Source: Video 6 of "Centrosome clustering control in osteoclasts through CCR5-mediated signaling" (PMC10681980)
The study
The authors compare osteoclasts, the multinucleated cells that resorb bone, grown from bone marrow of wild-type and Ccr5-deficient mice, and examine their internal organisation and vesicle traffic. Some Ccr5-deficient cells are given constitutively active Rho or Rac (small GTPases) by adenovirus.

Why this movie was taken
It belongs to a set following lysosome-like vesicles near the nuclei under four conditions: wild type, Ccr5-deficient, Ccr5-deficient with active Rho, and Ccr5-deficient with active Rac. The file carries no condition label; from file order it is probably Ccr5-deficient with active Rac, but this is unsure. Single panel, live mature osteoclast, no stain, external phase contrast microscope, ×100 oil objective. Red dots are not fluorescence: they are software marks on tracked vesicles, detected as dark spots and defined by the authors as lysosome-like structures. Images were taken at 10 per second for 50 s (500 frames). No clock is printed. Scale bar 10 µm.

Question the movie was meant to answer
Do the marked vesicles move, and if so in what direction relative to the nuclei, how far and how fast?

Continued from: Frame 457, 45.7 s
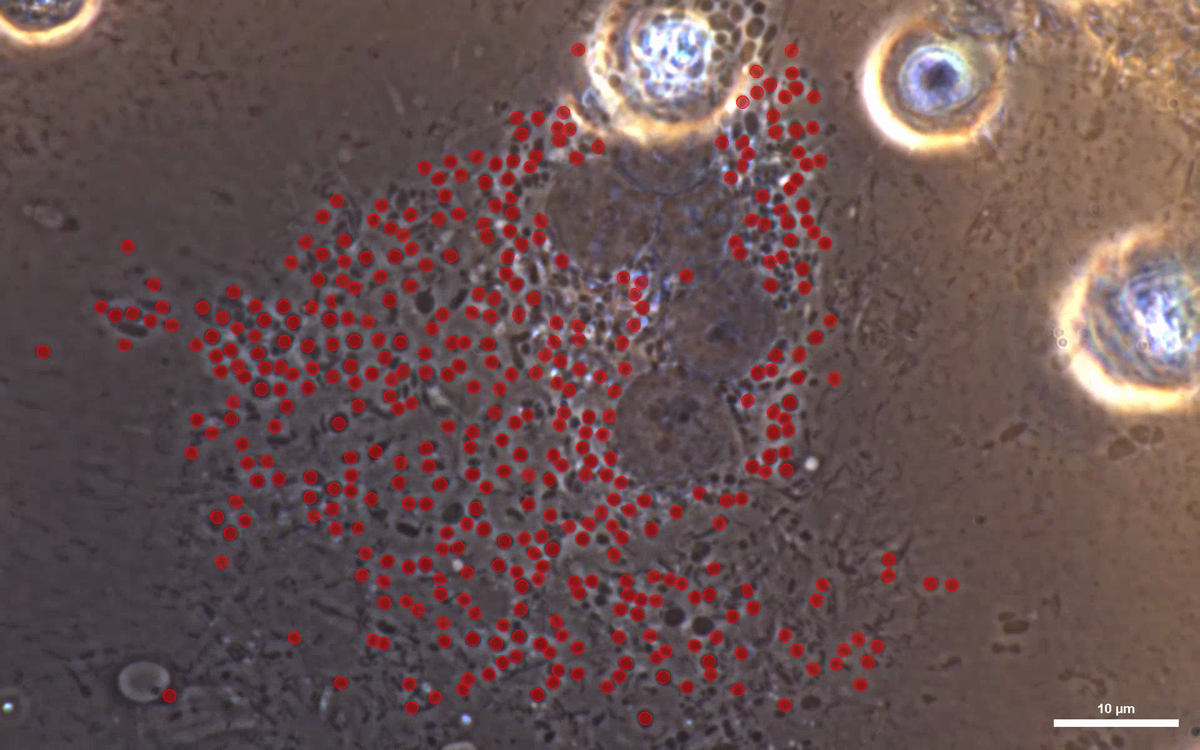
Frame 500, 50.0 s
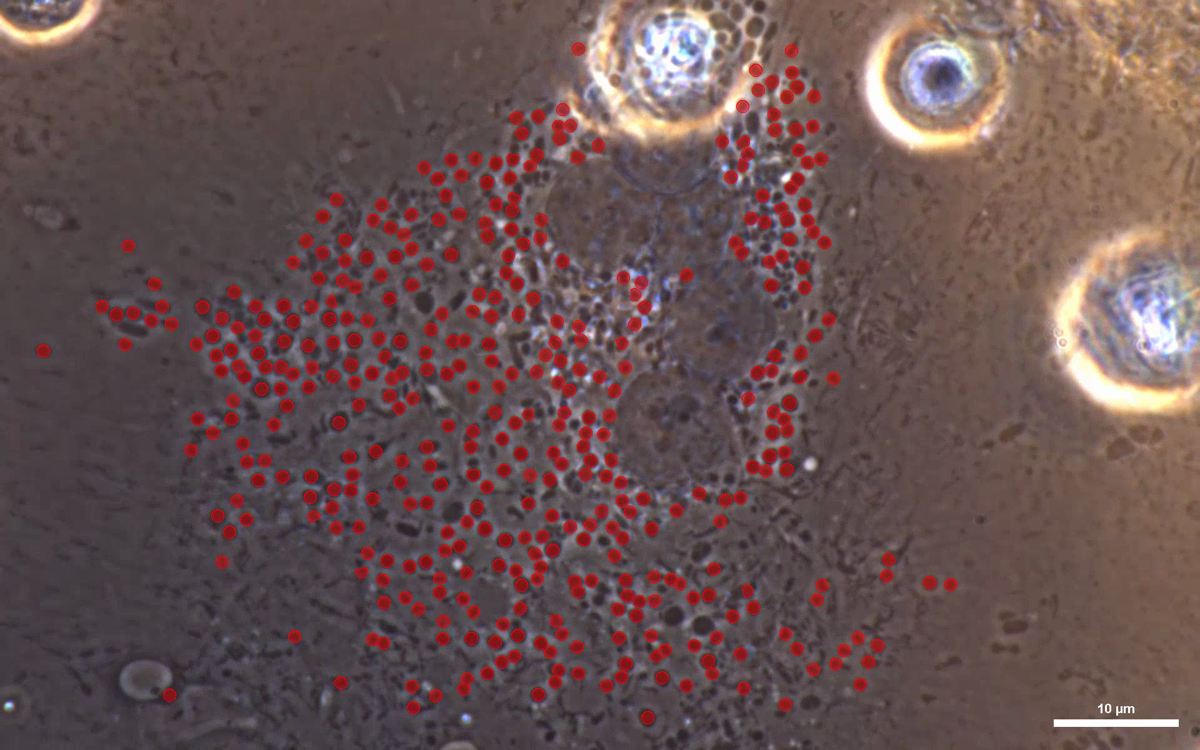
The osteoclast ends the 50 s recording with nearly all its vesicles held around the nuclei: about 96% shift by 0.2 µm or less in this interval and keep their neighbours. The vesicle beside the end nucleus that set off at about 42 s keeps going for another 0.6 µm, making 1.3 µm in all, obliquely toward that nucleus, and slows at the end. A vesicle at the far fringe moves about 0.4 µm roughly sideways to the nuclei, too little to call transport.

Outliers beyond the narrow band, including the two outermost, sit about 0.1 µm nearer the nuclei, as do the unmarked organelles around them. The creep has kept the same direction and pace throughout, so it is real. Because rods and particles of several kinds share it, slow retraction of the cytoplasm explains it better than separate dynein runs, though what drives the retraction is a guess.

So most vesicles here are held, consistent with tethering or balanced motors, while a very few make slow motor-like moves toward the nuclei at about 0.1-0.3 µm/s. This cell alone cannot say whether active Rac or CCR5 loss causes this.

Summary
A mature osteoclast uses lysosome-like vesicles to deliver acid hydrolases to the bone-facing membrane. In other cells, kinesins and dynein carry such organelles along microtubules, with pauses and tethering between runs. Here, the multinucleated cell kept its marked vesicles in a lopsided field, broad on one side of the nuclei and narrow on the other, from 0 to 50 s. Most kept their neighbours and shifted only about 0.1 µm per interval, so they behaved as held or confined cargo.

Two kinds of movement stood out. First, one vesicle ran about 5 µm toward the end nucleus between about 2 and 35 s, passing between two large stationary vesicles, pausing, resuming and then stopping. A handful of others stepped 0.5-1 µm in bursts, many of them inward, at about 13-19, 19-25 and 41-50 s. Second, the thin cytoplasm beyond the narrow band and below the broad field crept inward by about 0.5-1 µm, carrying vesicles and unmarked organelles together while the nuclei moved at most about 0.4 µm. Meanwhile, loosely attached rounded cells rocked or shifted independently.

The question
The movie answers this for this cell. Of 405 marked vesicles, half moved less than 0.5 µm net in 50 s, 90% less than 1 µm, and one moved 5.0 µm. The long run went toward the nuclei, averaging 0.1-0.2 µm/s and reaching 0.3 µm/s over two to three seconds; no outward run of comparable length occurred. Outliers beyond the narrow band mostly moved inward by about 0.5-1.6 µm and the farthest on the broad side by about 0.3-0.5 µm, or 0.01-0.03 µm/s. Vesicles beside the nuclei nearest the overlapping rounded cell instead shifted about 0.3 µm toward that cell. The three companion movies, one unlabelled cell each, show equally held vesicles, with a largest net move of only 1.3-1.7 µm, although two of them are shorter. Holding is therefore not peculiar to this cell, and one 5 µm run cannot be assigned to active Rac or CCR5 loss.

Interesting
First, one vesicle among about 400 travelled while its neighbours stood still. That selectivity points to its own motor, probably dynein, and suggests the others are restrained rather than lacking tracks. In HeLa cells, depleting dynein raised the mobile fraction of lysosomes (PMC8938454), so dynein may also help hold vesicles near the nuclei. I am confident of the run, not of the motor. Labelling LAMP1 and microtubules, then inhibiting dynein, would test it.

Second, the cell's cytoplasm contracted by about 1.4% in area over 30 s, while the three companion cells showed little net contraction (0.4% or less either way). Unmarked organelles shared the movement, so vesicle-specific transport cannot explain it. Actomyosin contraction or edge retraction is likely, and active Rac, an actin regulator, could be involved. Ccr5-deficient pre-osteoclasts had less active Rac and Rho (PMC5738403). The contraction is well supported; its cause is a guess from one cell. Repeating it in many labelled cells, with myosin II inhibited, would test this.

Third, the large rounded cell shifted about 2-3 µm overall, partly toward the osteoclast, while another moved out and back by about 1 µm. Passive rolling is likeliest; approach before fusion is only possible. Longer imaging with membrane labels, and tracking under gentle flow, would distinguish them.

